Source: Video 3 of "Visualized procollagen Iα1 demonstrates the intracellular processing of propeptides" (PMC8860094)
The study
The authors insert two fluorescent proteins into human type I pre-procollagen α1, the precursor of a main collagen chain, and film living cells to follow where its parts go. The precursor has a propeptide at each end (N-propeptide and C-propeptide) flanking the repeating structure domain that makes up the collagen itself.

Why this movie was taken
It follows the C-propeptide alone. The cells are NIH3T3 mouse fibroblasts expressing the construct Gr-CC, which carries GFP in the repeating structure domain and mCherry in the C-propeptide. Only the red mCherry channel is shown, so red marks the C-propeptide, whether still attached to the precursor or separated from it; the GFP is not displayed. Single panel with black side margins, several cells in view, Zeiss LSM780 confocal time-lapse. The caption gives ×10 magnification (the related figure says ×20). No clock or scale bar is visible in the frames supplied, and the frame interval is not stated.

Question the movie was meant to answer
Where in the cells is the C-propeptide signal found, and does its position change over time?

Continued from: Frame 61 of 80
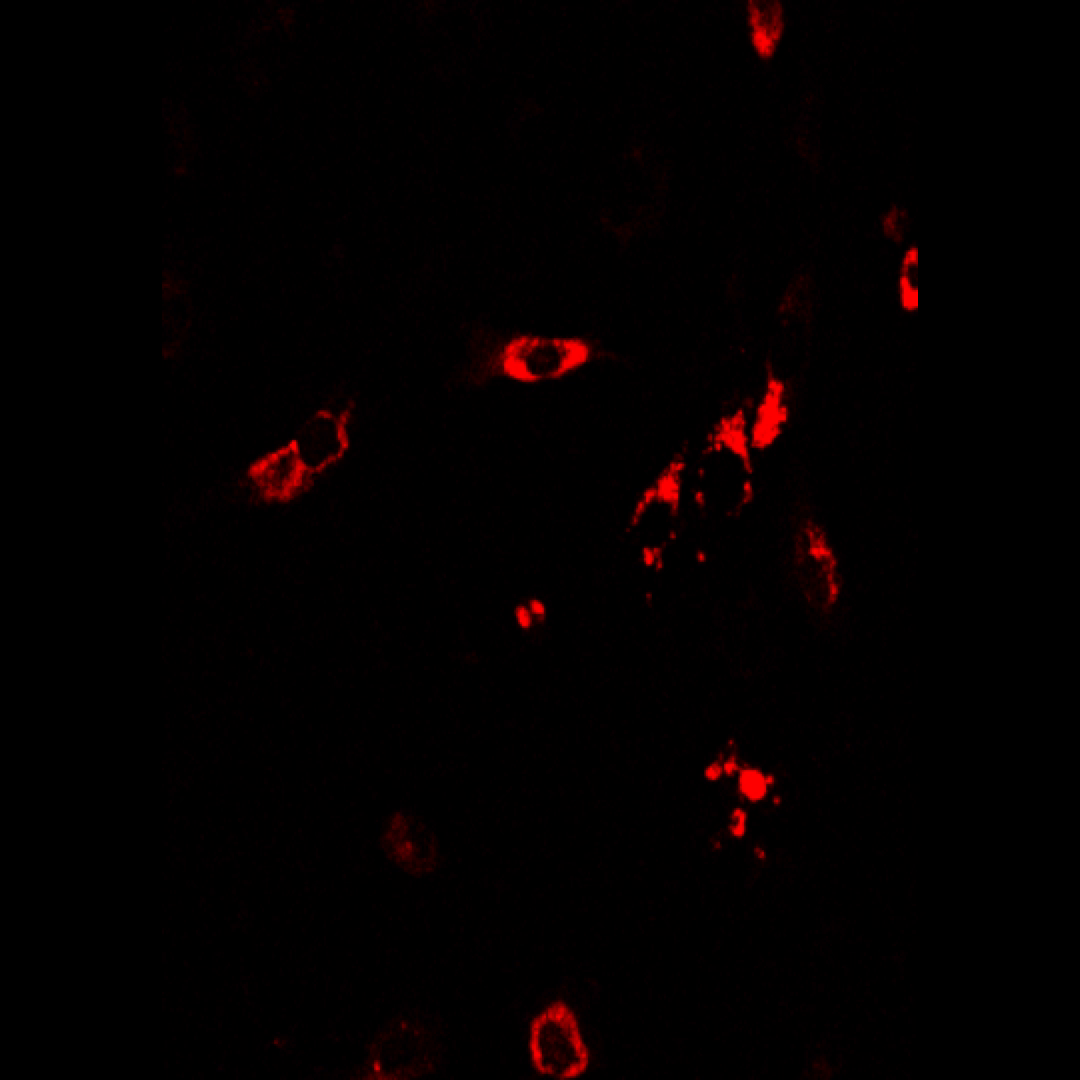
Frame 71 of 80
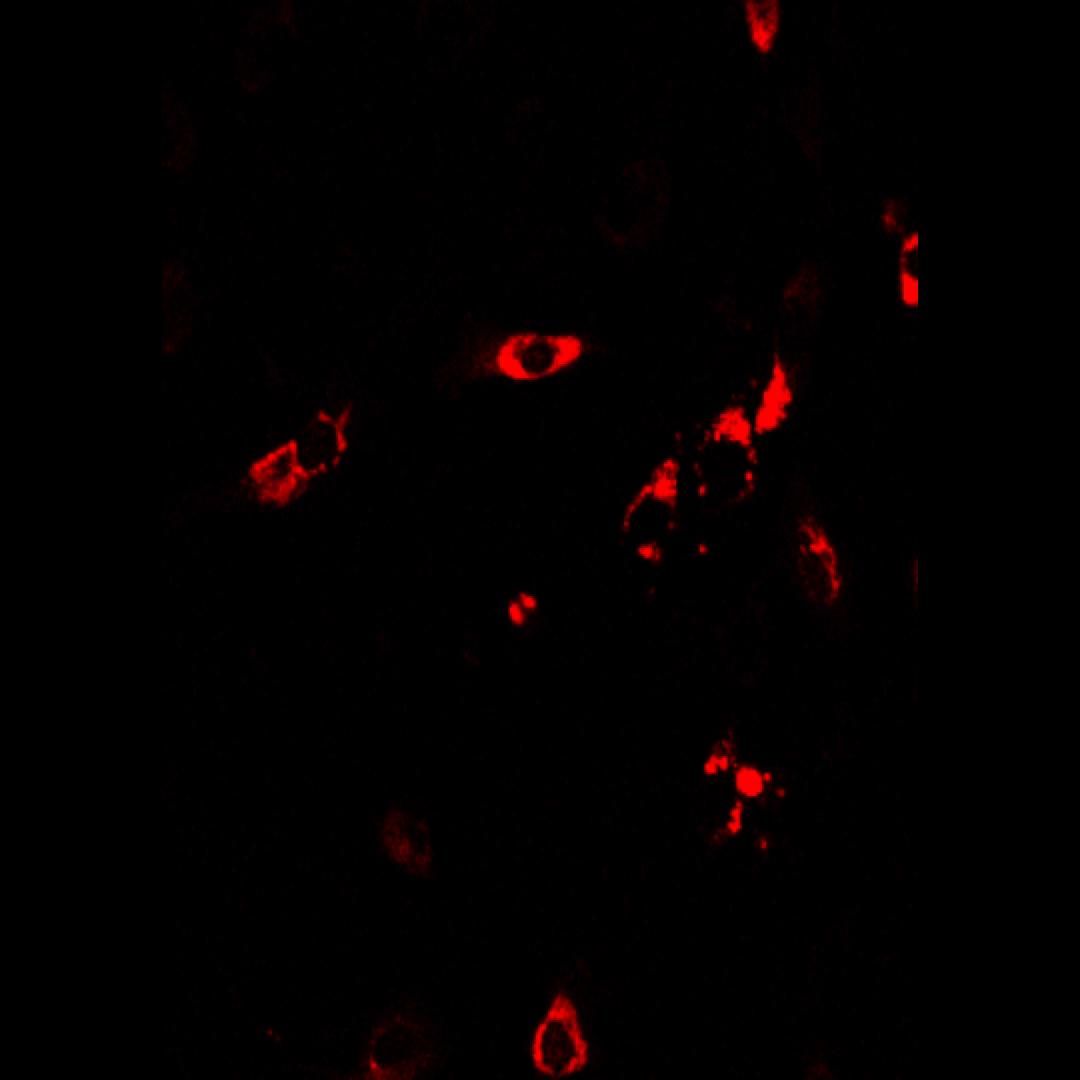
The fibroblast near the lower edge of the field is polarising, and its ER appears to follow. Its egg-shaped C-propeptide ring draws into a teardrop, mostly in the second half of the interval, with faint signal beyond the tip. The ring still encloses the nucleus, apart from a narrow gap at the rear, so the cell is probably extending a protrusion and pulling its ER network along microtubules, rather than sorting C-propeptide into a new compartment. The triangular cell's ER-like ring shifts away from its thin process, where signal fades, toward its broader faintly labelled side.

In the clump-bearing cells, stores keep exchanging shape with their surroundings. The middle clump compacts while puncta still skirt its probable nucleus. The leftmost clump loses its upper extension but keeps an arc along the nucleus. Its far-end puncta send out a brief string of fainter puncta, then gather again into one body as the string mostly disappears, supporting reversible clustering and short-lived excursions. A lone punctum nearby barely moves, so mobility differs among compartments. The lower cell's main mass becomes smaller and rounder. The large stores remain bright, with no visible release.

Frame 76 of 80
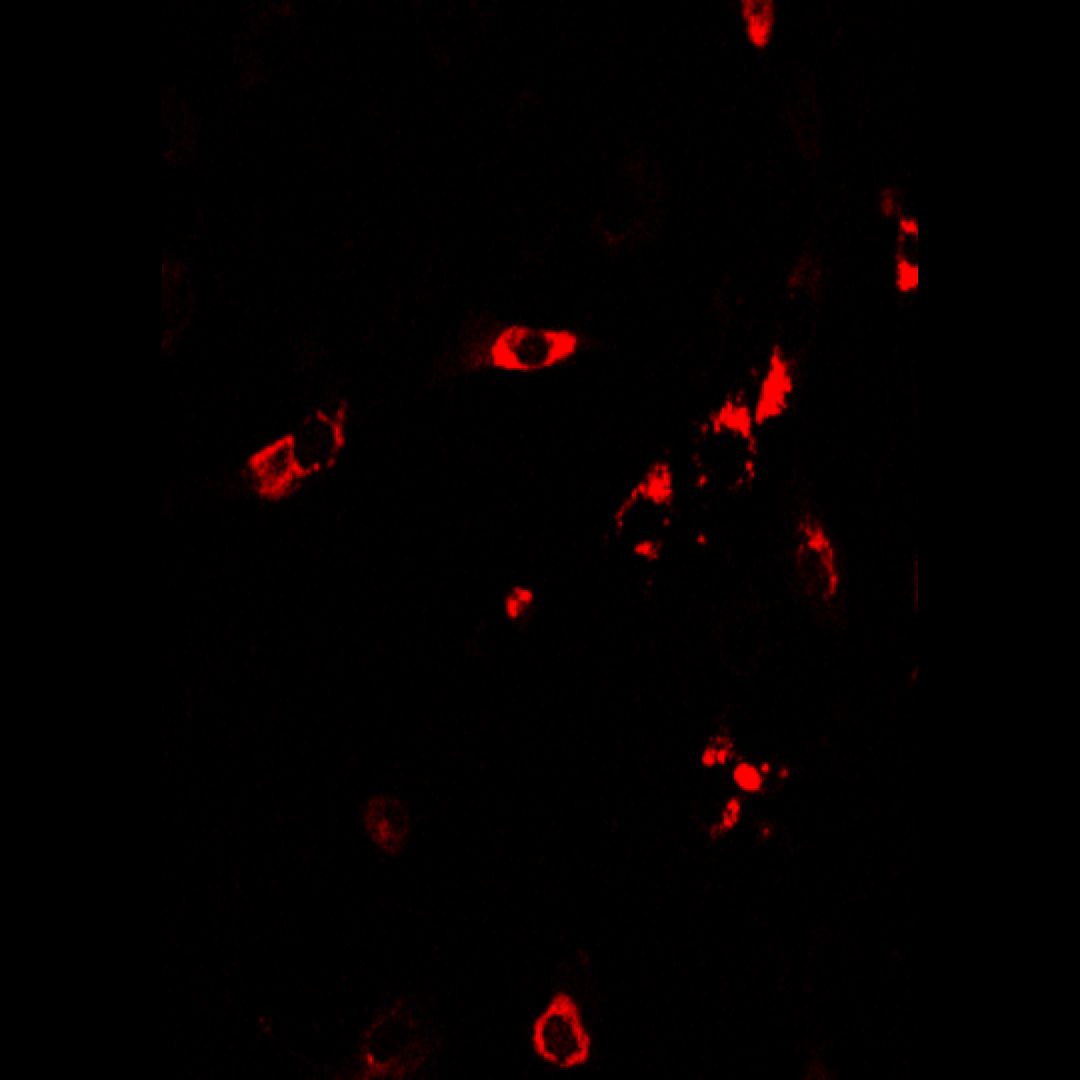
The fibroblast near the lower edge is relaxing its teardrop shape, and its C-propeptide-filled ER relaxes with it. The ring shortens and rounds around the nucleus, with faint signal still beyond the former tip. The polarisation noted earlier was therefore not sustained, probably because the protrusion lost tension or partly retracted. A dim cell above and to its left becomes more compact as it moves away, several times farther than the shared field drift, consistent with migration. The triangular cell keeps its ER-like ring; its small displacement is shared by several neighbours, so it is probably field drift rather than migration.

In the clump-bearing cells, traffic is local. The leftmost clump's perinuclear arc separates into beads, and the isolated pair of bright bodies draws together until no gap can be resolved. The lower cell's trailing compartments alternate between a beaded file and a more compact body, the compact form appearing only briefly at the end. This supports reversible clustering, though fusion cannot be excluded for the pair. The large stores remain bright, with no visible release; synthesis could still offset unseen secretion.

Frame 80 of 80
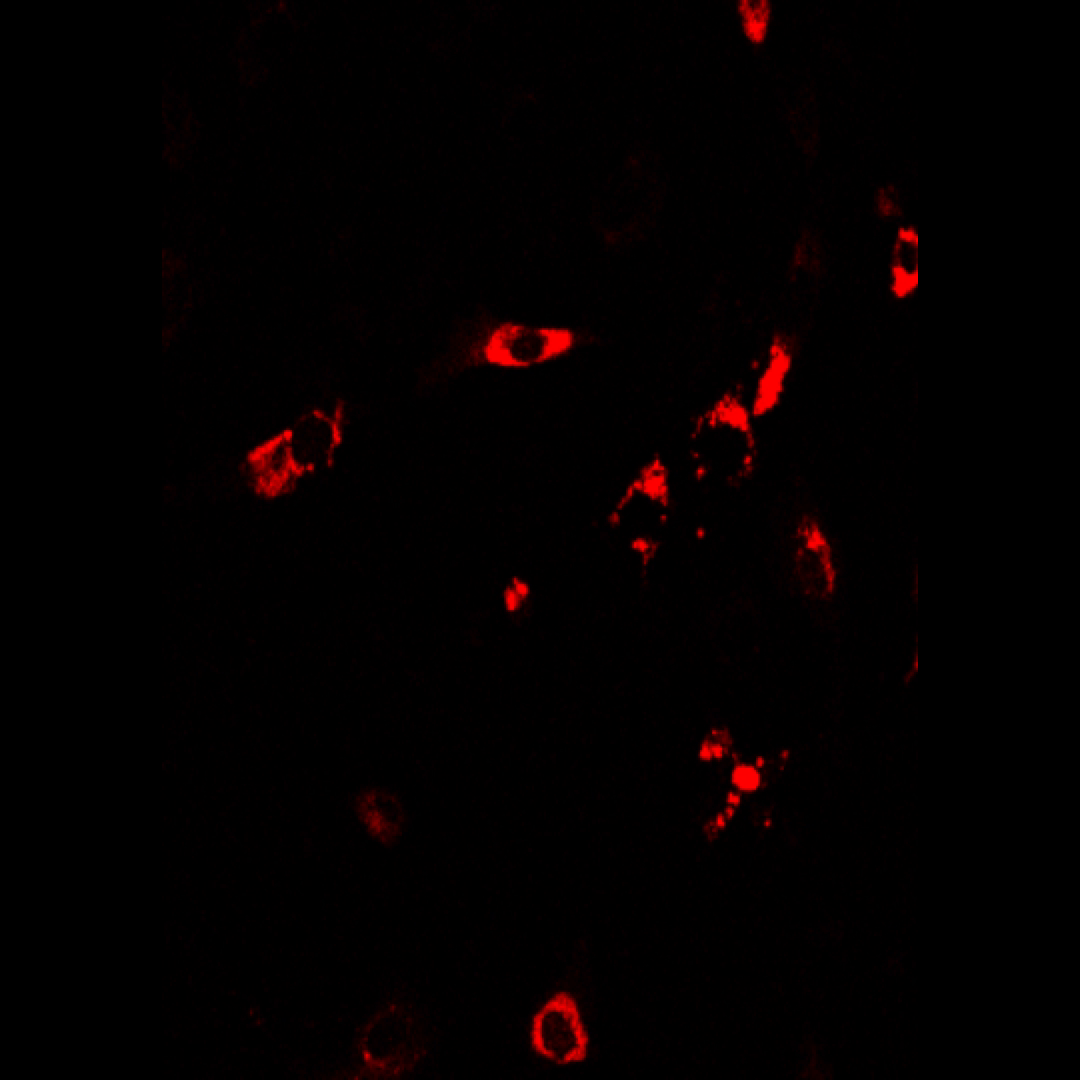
The clump-bearing cells are still moving C-propeptide locally as the movie ends. In the lower cell, the briefly compact trailing body opens into a file of beads reaching back to the main mass, as expected of clustering rather than lasting fusion. The leftmost cell's far-end body sends out a short, faint tail away from the probable nucleus, clearest midway through the interval, as if motors draw compartments along microtubules. The lone punctum nearby stays put. At the right margin, signal now joins around the dark space, supporting a cell whose compartments surround its nucleus.

The triangular and lower-edge cells keep ER-like rings. Over the movie, C-propeptide shifts position within cells, but the ER-like and clumped patterns largely persist. Its amount diverges: signal in the triangular cell ends about 40% above its start and in the elongated cell about 25% above, while the clustered group falls by roughly an eighth and a dim ring-bearing neighbour gains about a tenth. The rises suggest net accumulation, perhaps helped by thickening of the cells in the focal plane; the fall could be degradation, secretion, bleaching or movement out of focus. No release or extracellular deposit is visible, and mCherry alone cannot show whether the propeptide has been cleaved.

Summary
These fibroblasts make procollagen whose C-propeptide carries mCherry. In other work, C-propeptides start assembly of three chains in the ER (PMC6181919) and are cleaved around or after export. Here, some cells hold the signal in ER-like rings and others in dense clumps with puncta, both largely excluded from the nucleus (frame 1).

Through frames 1–41, puncta move along and around probable nuclei, outward and back, as expected of motor-driven carriers or endolysosomes. By frame 51 the triangular cell has withdrawn its upper corner and become spindle-shaped; its nucleus and ring then travel toward its broader side, trailing a thin process. The elongated cell loses signal from its long process and packs its ER into a denser block (frames 41–80). Clumps loosen into strands and beads around frame 51, partly regather by frame 71, and some bead again by frame 80, so clustering is reversible.

Amounts diverge. Total signal ends about 40% higher in the triangular cell, rising mostly before frame 31, and about 25% higher in the elongated cell. It falls by about an eighth in the clustered group, while a dim ring-bearing neighbour changes by only about a tenth. Saturation of the clumps makes these values approximate. Two apparent gains or losses are only cells crossing the field edge: the right-margin cell nearly leaves and returns, and a lower-edge cell's bright clump passes out of view.

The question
The movie answers this partly. C-propeptide signal lies inside the cells, mainly around the nucleus: in ER-like rings in the triangular and lower-edge cells, in clumps and puncta in the clustered group and lower cell, and in both forms in the elongated cell. Its position changes: rings follow cell shape and movement (frames 31 to 80), while puncta and clump edges rearrange throughout. I saw no switch from ring to clump, no rise in signal between cells and no extracellular deposit. Processes carry little C-propeptide; in the companion two-colour movie of the same construct (Video 1), several processes likewise show GFP with relatively little mCherry. Compartment identity, cleavage and secretion remain unresolved here, because there are no organelle markers, GFP is hidden, released propeptide could diffuse away, and the frame interval is unknown.

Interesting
1. Two cells with ER-like signal brighten while the clump-bearing group slowly dims (frames 1 to 80). Cells may differ in folding, export or degradation of procollagen. About 20% of new type I procollagen is estimated to go to lysosomes (PMC6331724), and procollagen can also form condensates in the ER (PMC13255678). The divergence is measured, but its cause is a guess; cell thickness, bleaching and focus could contribute. Test with z-stacks, ER, Golgi and lysosome markers, ascorbate to aid folding, and bafilomycin to block lysosomal degradation.

2. The middle clustered cell moves with its clump on the leading side of its probable nucleus (frames 51 to 80), beyond the shared field drift. Migrating cells can place the Golgi ahead of the nucleus (PMC8963884), so the clump may be part of a polarised secretory or endolysosomal system. The triangular cell also moves but without a clump, so a clump is not required. Confidence is low to moderate. Test with Golgi and centrosome markers plus nocodazole.

3. The lower cell's main mass loses about a third of its area and becomes rounder while smaller bodies part from it and rearrange (frames 21 to 80). It may be a stalled ER inclusion or a large lysosome. In Video 1 a clump-bearing cell has more mCherry relative to GFP than its neighbours, which acid quenching of GFP or a separated C-propeptide could explain. Test with FRAP, lysosomal dye and correlative electron microscopy.

